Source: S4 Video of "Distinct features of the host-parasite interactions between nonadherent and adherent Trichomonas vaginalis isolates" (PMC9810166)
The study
The authors compare two isolates of the parasite T. vaginalis, T1 (classed as nonadherent, grown as free-swimming flagellates) and TH17 (classed as adherent), using binding assays, electron microscopy and live imaging, with and without human vaginal epithelial cells.

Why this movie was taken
It records live T1 trophozoites on a glass slide; the caption mentions no host cells and no drug treatment. A companion movie shows TH17 in the same setting. It is a single grey panel, apparently transmitted light (the paper names DIC for this imaging), with no fluorescent marker. The paper names flagella and the axostyle (a microtubule structure that can extend beyond the cell body) as parts of the cell. The black borders and the 'EaseUS Video Editor' mark come from video editing. No clock or scale bar is seen in the first and last frames. The frame interval is uncertain: the related figure legend says 1 frame per 30 s over 30 min, but the motility methods say 10 frames per s.

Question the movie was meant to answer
How does a T1 trophozoite move and behave in relation to the glass surface?

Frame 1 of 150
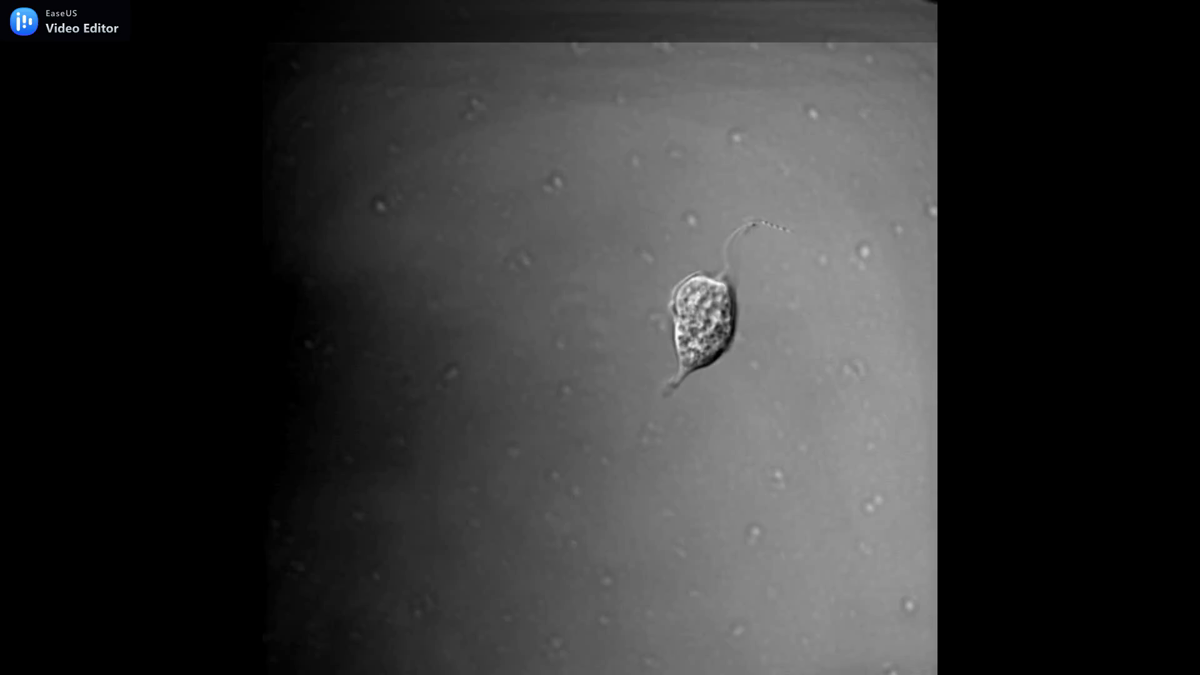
Trichomonas vaginalis swims with a front-end motor: from other work, four anterior flagella beat to pull the cell, while a fifth runs back along the body as the edge of an undulating membrane. A microtubule ribbon, the axostyle, stiffens the cell lengthwise and can push out a tail at the rear. On a suitable surface the parasite can also flatten, spread and crawl by actin-driven protrusion. The movie asks which of these T1, the nonadherent isolate, does on bare glass with no host cells to supply attachment cues.

At the start, this trophozoite keeps the compact pear shape of a free-swimming flagellate. The anterior flagella extend from one end as what looks like a single curved strand, probably several lying together; its dotted outer part may be an imaging artefact of fast beating. The thin ridge along the anterior flank is probably the undulating membrane. The opposite end tapers into a short stalk, most likely the axostyle tip with membrane around it, and its blurred end could be touching the glass or lying out of focus. The cytoplasm is packed with granules, probably including hydrogenosomes and vacuoles. No spread lamella surrounds the body, so the cell is not flattened on the glass, but one frame cannot show whether it is swimming or tethered.

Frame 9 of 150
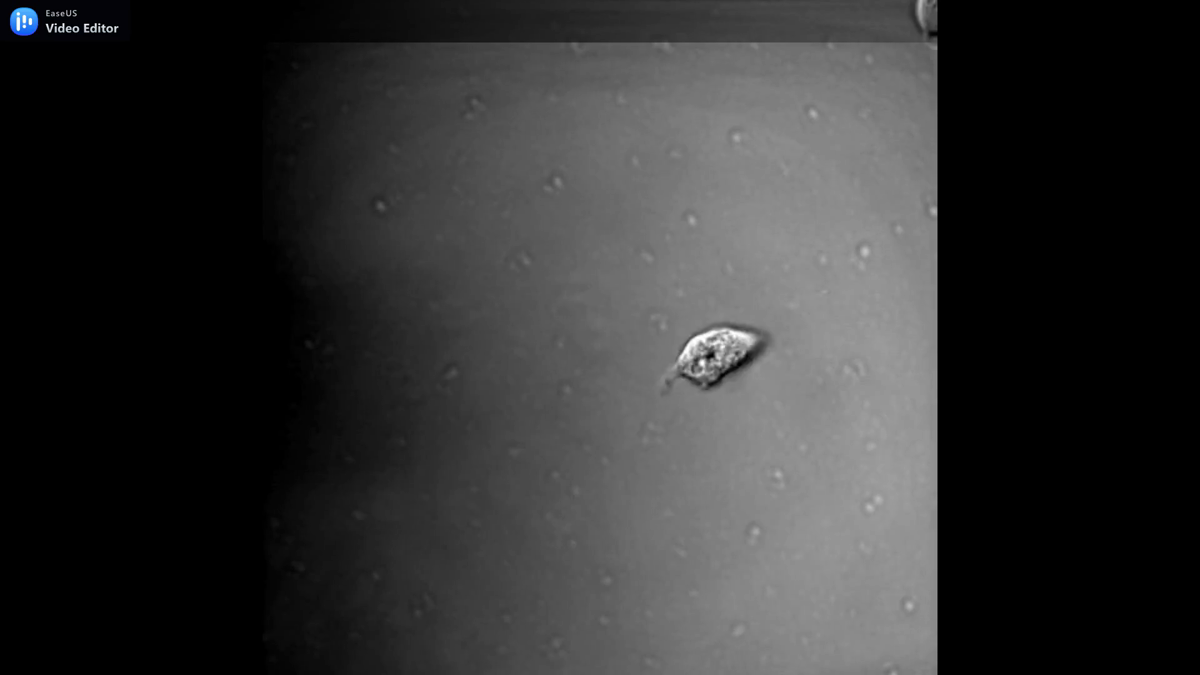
The trophozoite is tethered by its rear end and swings about that point, which settles the earlier doubt about swimming versus tethering. The stalk tip keeps its place among the stationary particles while the body swings around it and its front turns to one side. Probably the membrane over the axostyle tip sticks to the glass, and flagellar beating, unable to carry the cell away, turns it on this anchor instead.

The anterior flagella first splay into several strands, supporting the guess that the single strand was a bundle. They then drop from view as the body looks shorter and, later, narrower, with a blurred front edge. This fits a cell rolling and tilting its front out of the focal plane, hiding the flagella, better than loss of flagella, though some body contraction is possible. No lamella spreads over the glass, so contact so far looks like a small rear attachment rather than amoeboid adhesion.

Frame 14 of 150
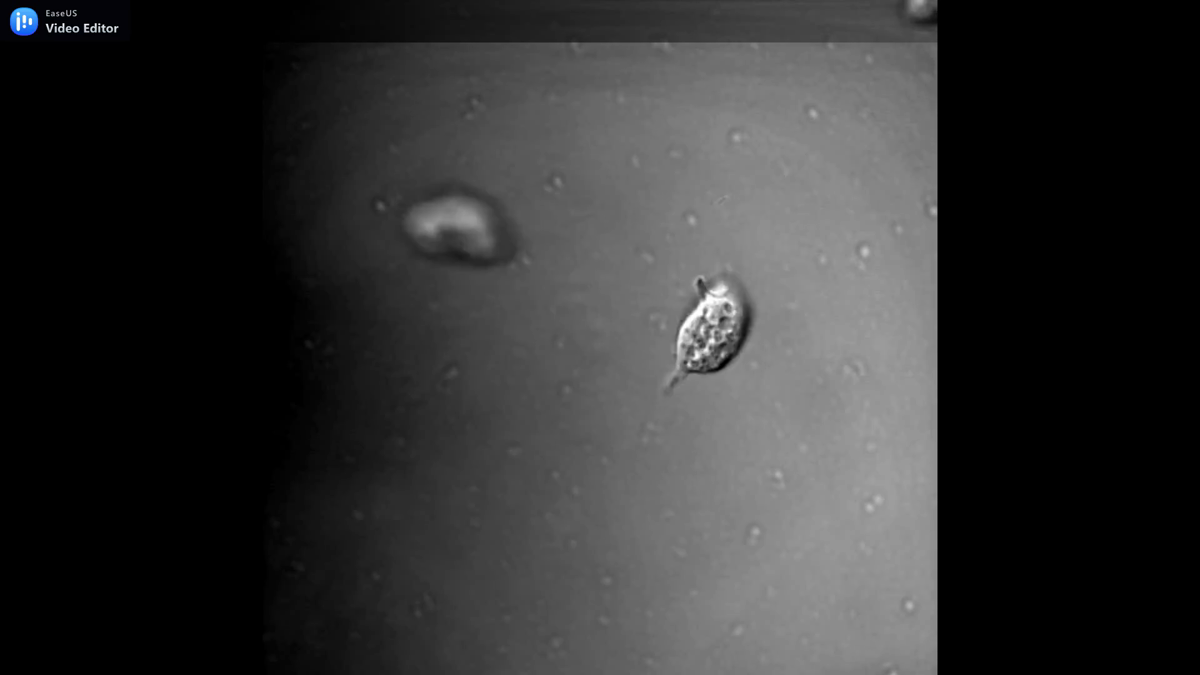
The tethered T1 cell keeps pivoting and rolling on its rear anchor: the stalk tip holds its place among the resting particles while the body swings back through a short, rounded profile to a longer pear. The granules come into view in a new arrangement, so a different face of the cell is probably turned toward us. Rolling and tilting explain most of the shape change, though some real contraction and re-extension remains possible. Short streaks ahead of the front are probably flagellar segments crossing the focal plane, which would support the earlier view that the flagella were hidden, not lost. The small hook now at the front could be a flagellar base or a fold of the undulating membrane.

A second, strongly defocused trophozoite enters and covers more than a body length in one step, changing outline as it goes. It is probably swimming and tumbling off the focal plane, although drift in fluid away from the glass is possible. So untethered cells share this field, and the anchored cell still spreads no lamella.

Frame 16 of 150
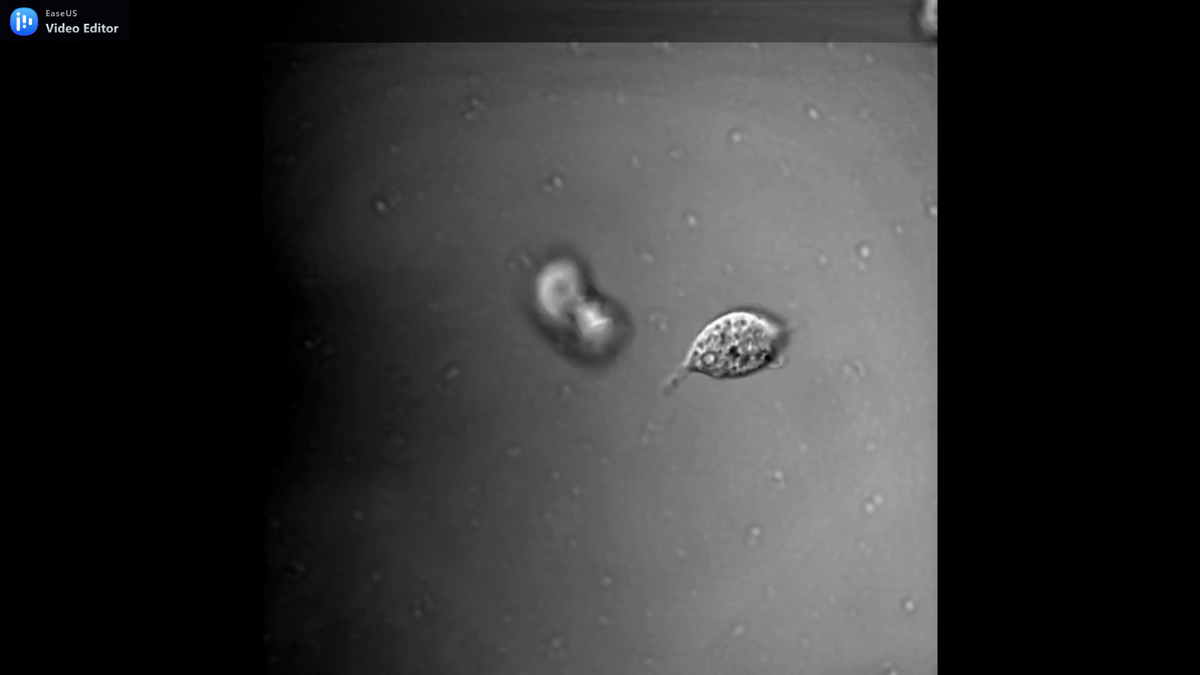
The tethered T1 cell rolls and swings on its rear anchor while its stalk hardly moves. The stalk keeps its tip position and nearly its angle, but the body passes from one side of the stalk's line to the other. The hook at the front is gone, and a thin loop now lies on the opposite flank, with a new pattern of granules in focus. An off-axis body rolling about a stiff axostyle would explain all of this; bending where stalk meets body is the alternative. The driving force is probably the flagella, seen only as faint strands at the front. The stillness just before the turn is probably a repeated video frame, not a rest.

The second trophozoite moves about a body length closer and now looks two-lobed. It is probably tumbling above the focal plane, though defocus leaves a dividing cell or a pair possible. The resting particles do not shift, but they cannot rule out flow higher up. There is still no contact between the cells and no spreading lamella.

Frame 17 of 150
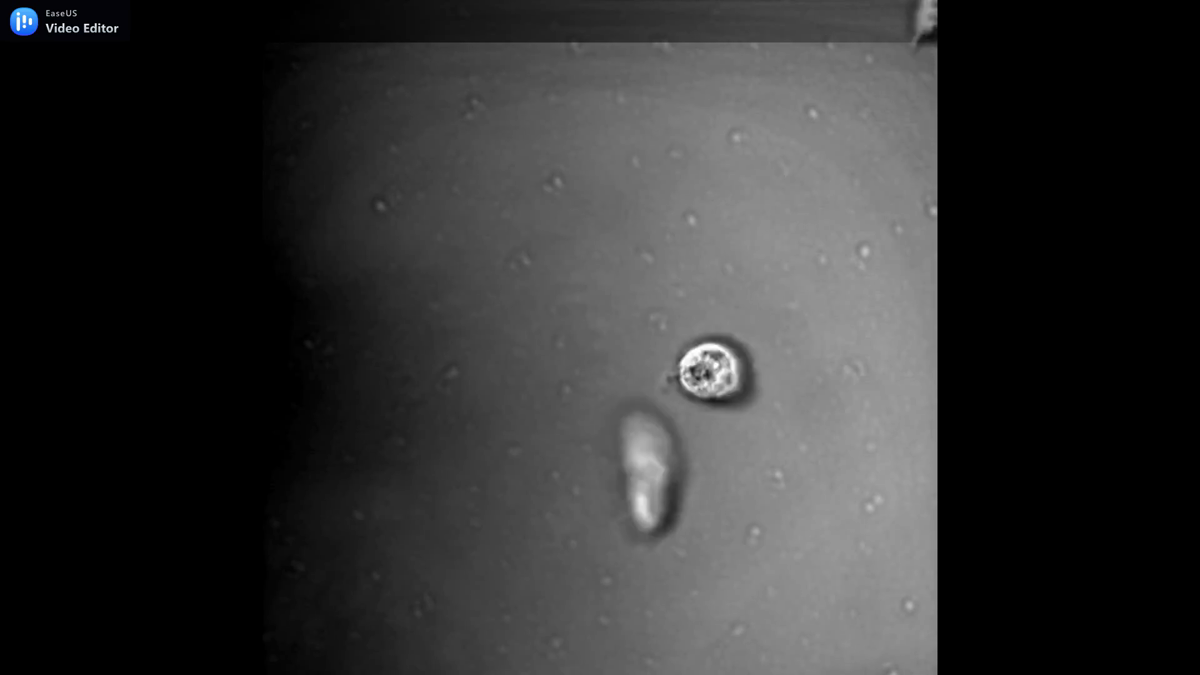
The tethered T1 cell tips up on its rear anchor, so we now look at it nearly end-on. The long pear becomes a small, round profile with a thick defocused shadow on the side away from the stalk. The stalk looks shorter, yet its tip stays at the same spot among the resting particles. The body has therefore pivoted about the anchor, probably lifting its front out of focus, and the granules seen are likely those of a slice nearer the rear. Real rounding by contraction could add to this, but the change resembles the earlier short profile, which reversed.

The second trophozoite travels about one and a half body lengths past the stalk side, still out of focus and now a single long shape. This favours one tumbling cell over a pair, though a dividing cell is not excluded. Its passage might have stirred fluid that helped tip the anchored cell, but flagellar beating alone could do it. Neither cell spreads a lamella.

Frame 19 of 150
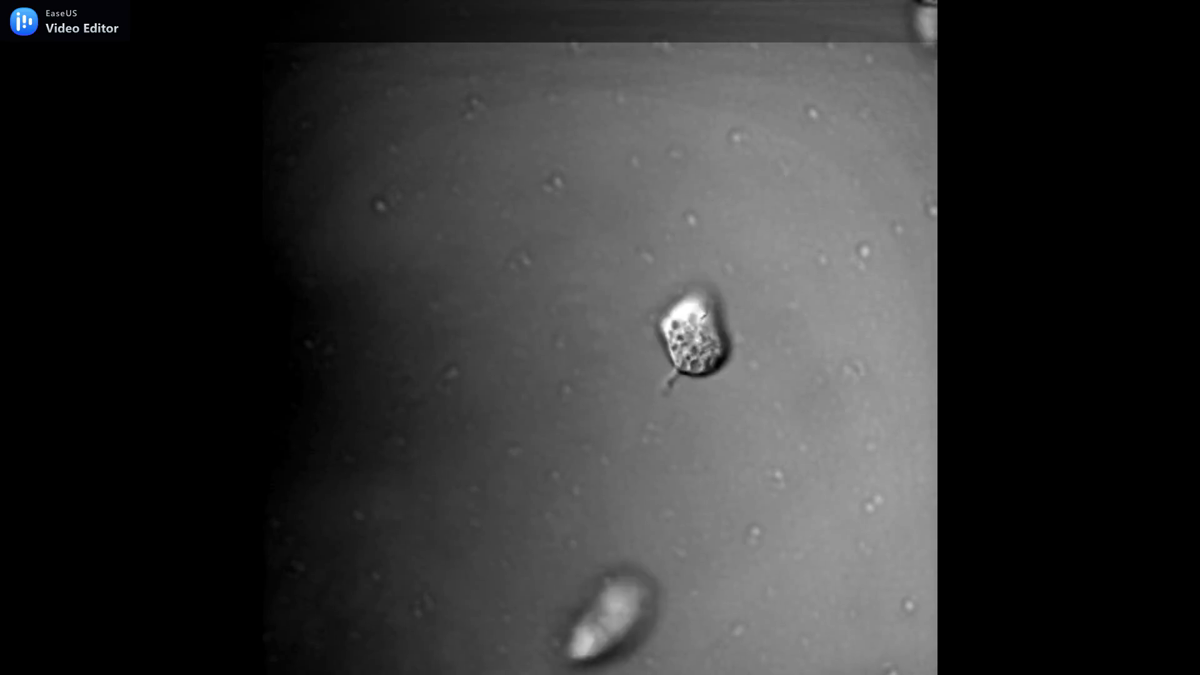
The tethered T1 cell swings round on its rear anchor and tips back down, regaining a longer profile with the stalk again in clear view. The stalk tip stays close to its old place among the resting particles, but the stalk itself has turned with the body. This puts a hinge at the attached tip, in addition to the rolling seen before. The return to length supports tilting as the cause of the round profile, though contraction followed by re-extension would also reverse. Granules and vacuole-like bodies are sharp at the rear while the front is blurred, so the front probably still points out of focus, which would hide the flagella.

The second trophozoite moves on by more than a body length, turning and leaving without contact. The anchored body now points the opposite way, whereas a shared current should sweep it downstream of its anchor. This favours both cells moving by their own flagella, unless flow differs away from the glass.

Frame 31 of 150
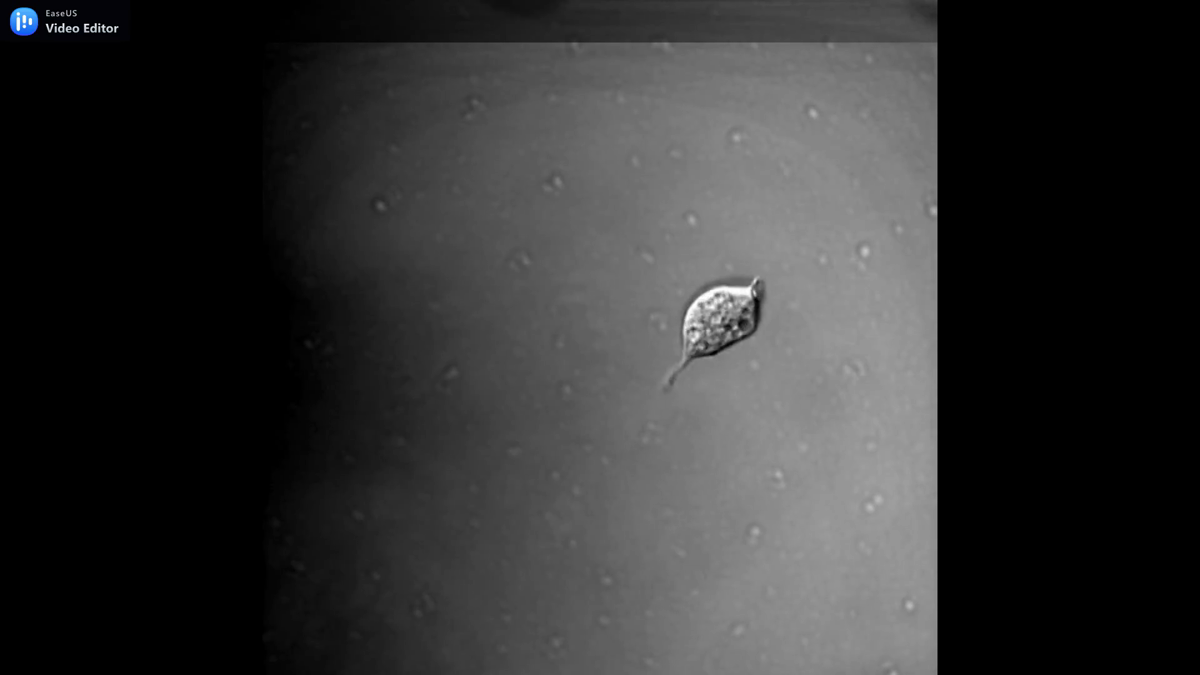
The tethered T1 cell lowers its front into focus and swings partly back on its rear anchor, with its flagella still active. They first reach nearly a body length ahead as fine strands, then appear as changing loops folded at the front, and now only a short hook projects there. This confirms that they had been hidden, not lost. The changes fit different phases of beating, but the sampling is too coarse to follow a stroke, and the hook may be a bundled base or a membrane fold.

The stalk tip holds its spot while the visible stalk lengthens by a little over half and lines up with the body, whose rear now tapers into it. Tilting down can explain the first return of body length, but the stalk keeps lengthening after the body is already in focus at full length. Real extension is therefore more likely: flagellar pull against the anchor may draw out the rear membrane or slide the body forward along the axostyle.

The second trophozoite has left, yet the anchored cell keeps turning, so its passage is not needed to drive this motion. Still no lamella spreads.

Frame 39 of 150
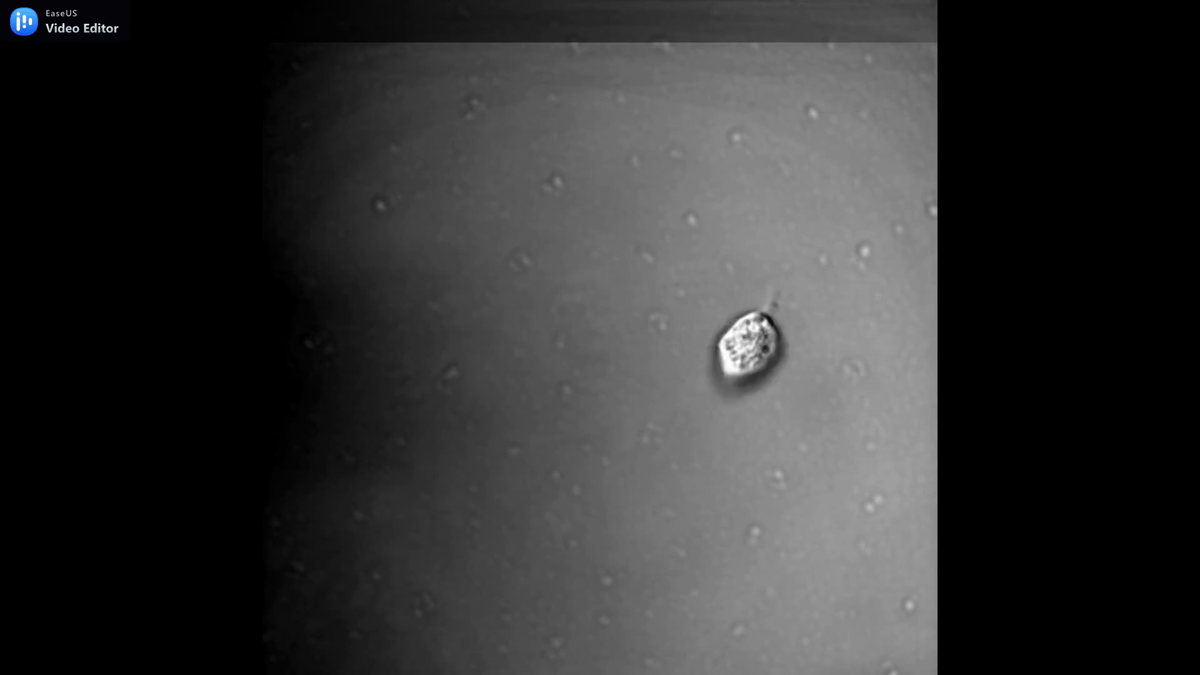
The T1 trophozoite lets go of its rear anchor, and its stalk now sweeps around the body instead of the body around the stalk. The stalk tip first holds nearly the same spot while the front rolls and flagellar strands flicker there. It then leaves that spot abruptly and travels more than a body length, as the stalk turns from trailing behind to the opposite side of the body. The background particles stay put and the body's centre barely shifts, so the cell spins nearly in place before tipping up into a short, defocused profile.

Flagellar pull probably broke a weak attachment; the stalk's earlier lengthening fits tension on it, though release by the cell itself is possible. Once free, off-axis beating would turn the cell, but a hidden contact under the body could also serve as a pivot. The faint strand now projecting is probably the stalk after further turning, although flagella cannot be excluded. Attachment was therefore reversible, and no lamella formed.

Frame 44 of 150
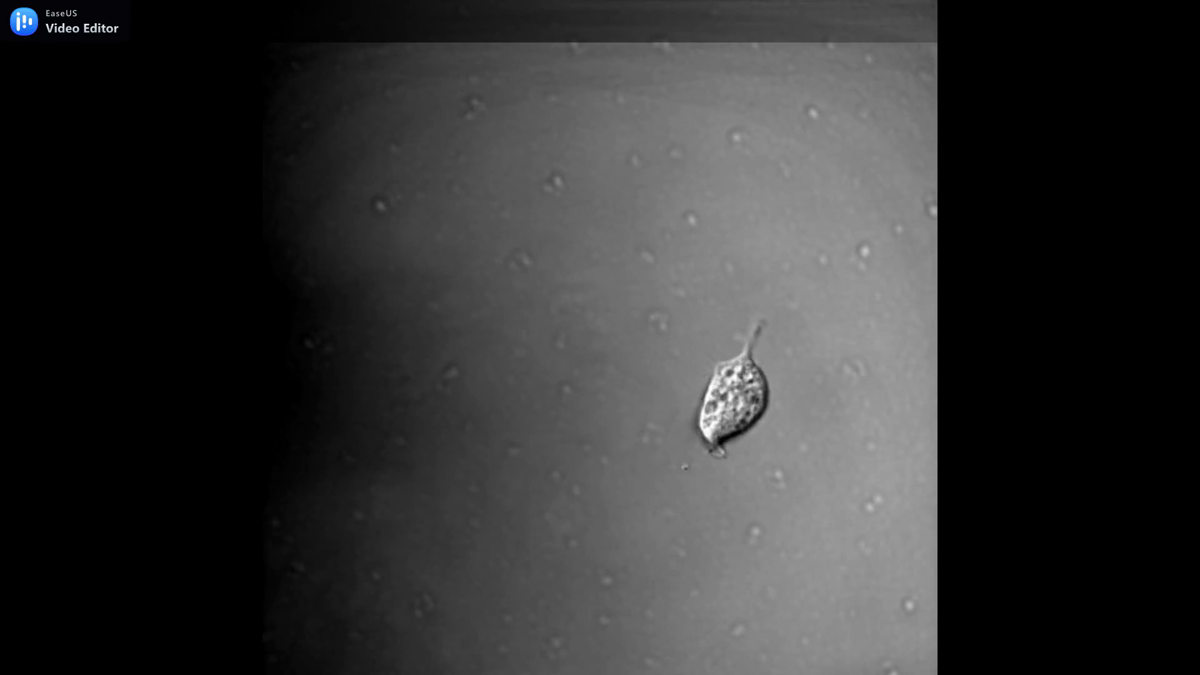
The T1 trophozoite lowers its front back into focus and probably catches the glass again with its rear tip. The stalk tip first shifts by a fraction of a body length, then holds one spot among the resting particles while the body rolls and its front swings slightly. That resembles the earlier tethering, though so brief a hold could also be a free cell pausing. If it is attachment, the axostyle tip can stick, let go and stick again within one cell.

The faint strand left uncertain earlier is the stalk: it stays joined to the rear as flagella appear at the opposite end, first as fine strands beside the front, then as a single strand, and now as a small loop. The isolated speck ahead is probably a flagellar segment crossing focus, or debris.

The body briefly looks angular before regaining its pear shape, so it may deform as well as tilt. Its rear now tapers into the stalk, perhaps under renewed flagellar pull, and still no lamella spreads.

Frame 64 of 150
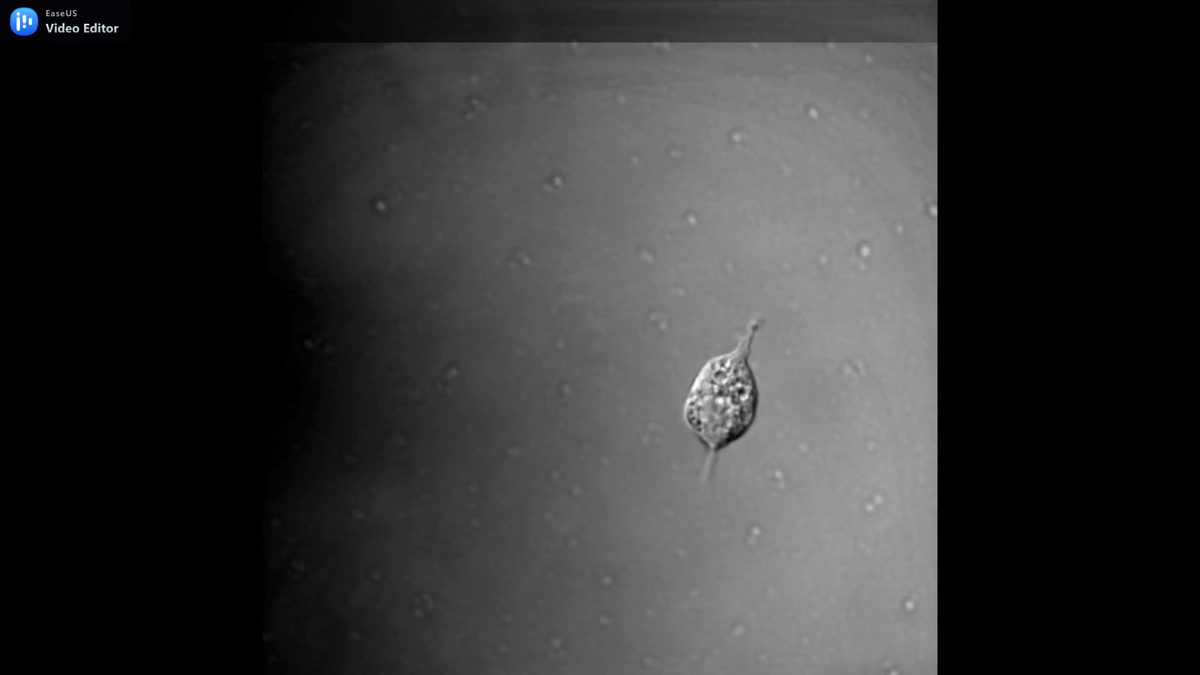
The T1 trophozoite has re-anchored by its rear tip. The tip keeps essentially one spot among the resting particles while the body swings to one side, back and a little past its start, then settles. This makes the earlier possibility of a brief pause in a free cell unlikely: attachment was lost and regained within one cell.

At the extreme of the swing the front points well off the stalk's line, and afterward the stalk itself is kinked with a small knob at its tip. The rear extension therefore seems to bend, perhaps as flexible membrane at or beyond the axostyle's end. The angular, broad body at that moment suggests deformation as well as rolling.

Flagella loop at the front, vanish as it blurs, then reappear as a straight bundle. The speck ahead appears in changing places, favouring a flagellar segment over debris.

Another defocused trophozoite, perhaps the earlier one, changes from two-lobed to compact to a faint ring as it passes at a distance, probably tumbling farther from focus. The anchored cell neither follows it nor spreads a lamella.

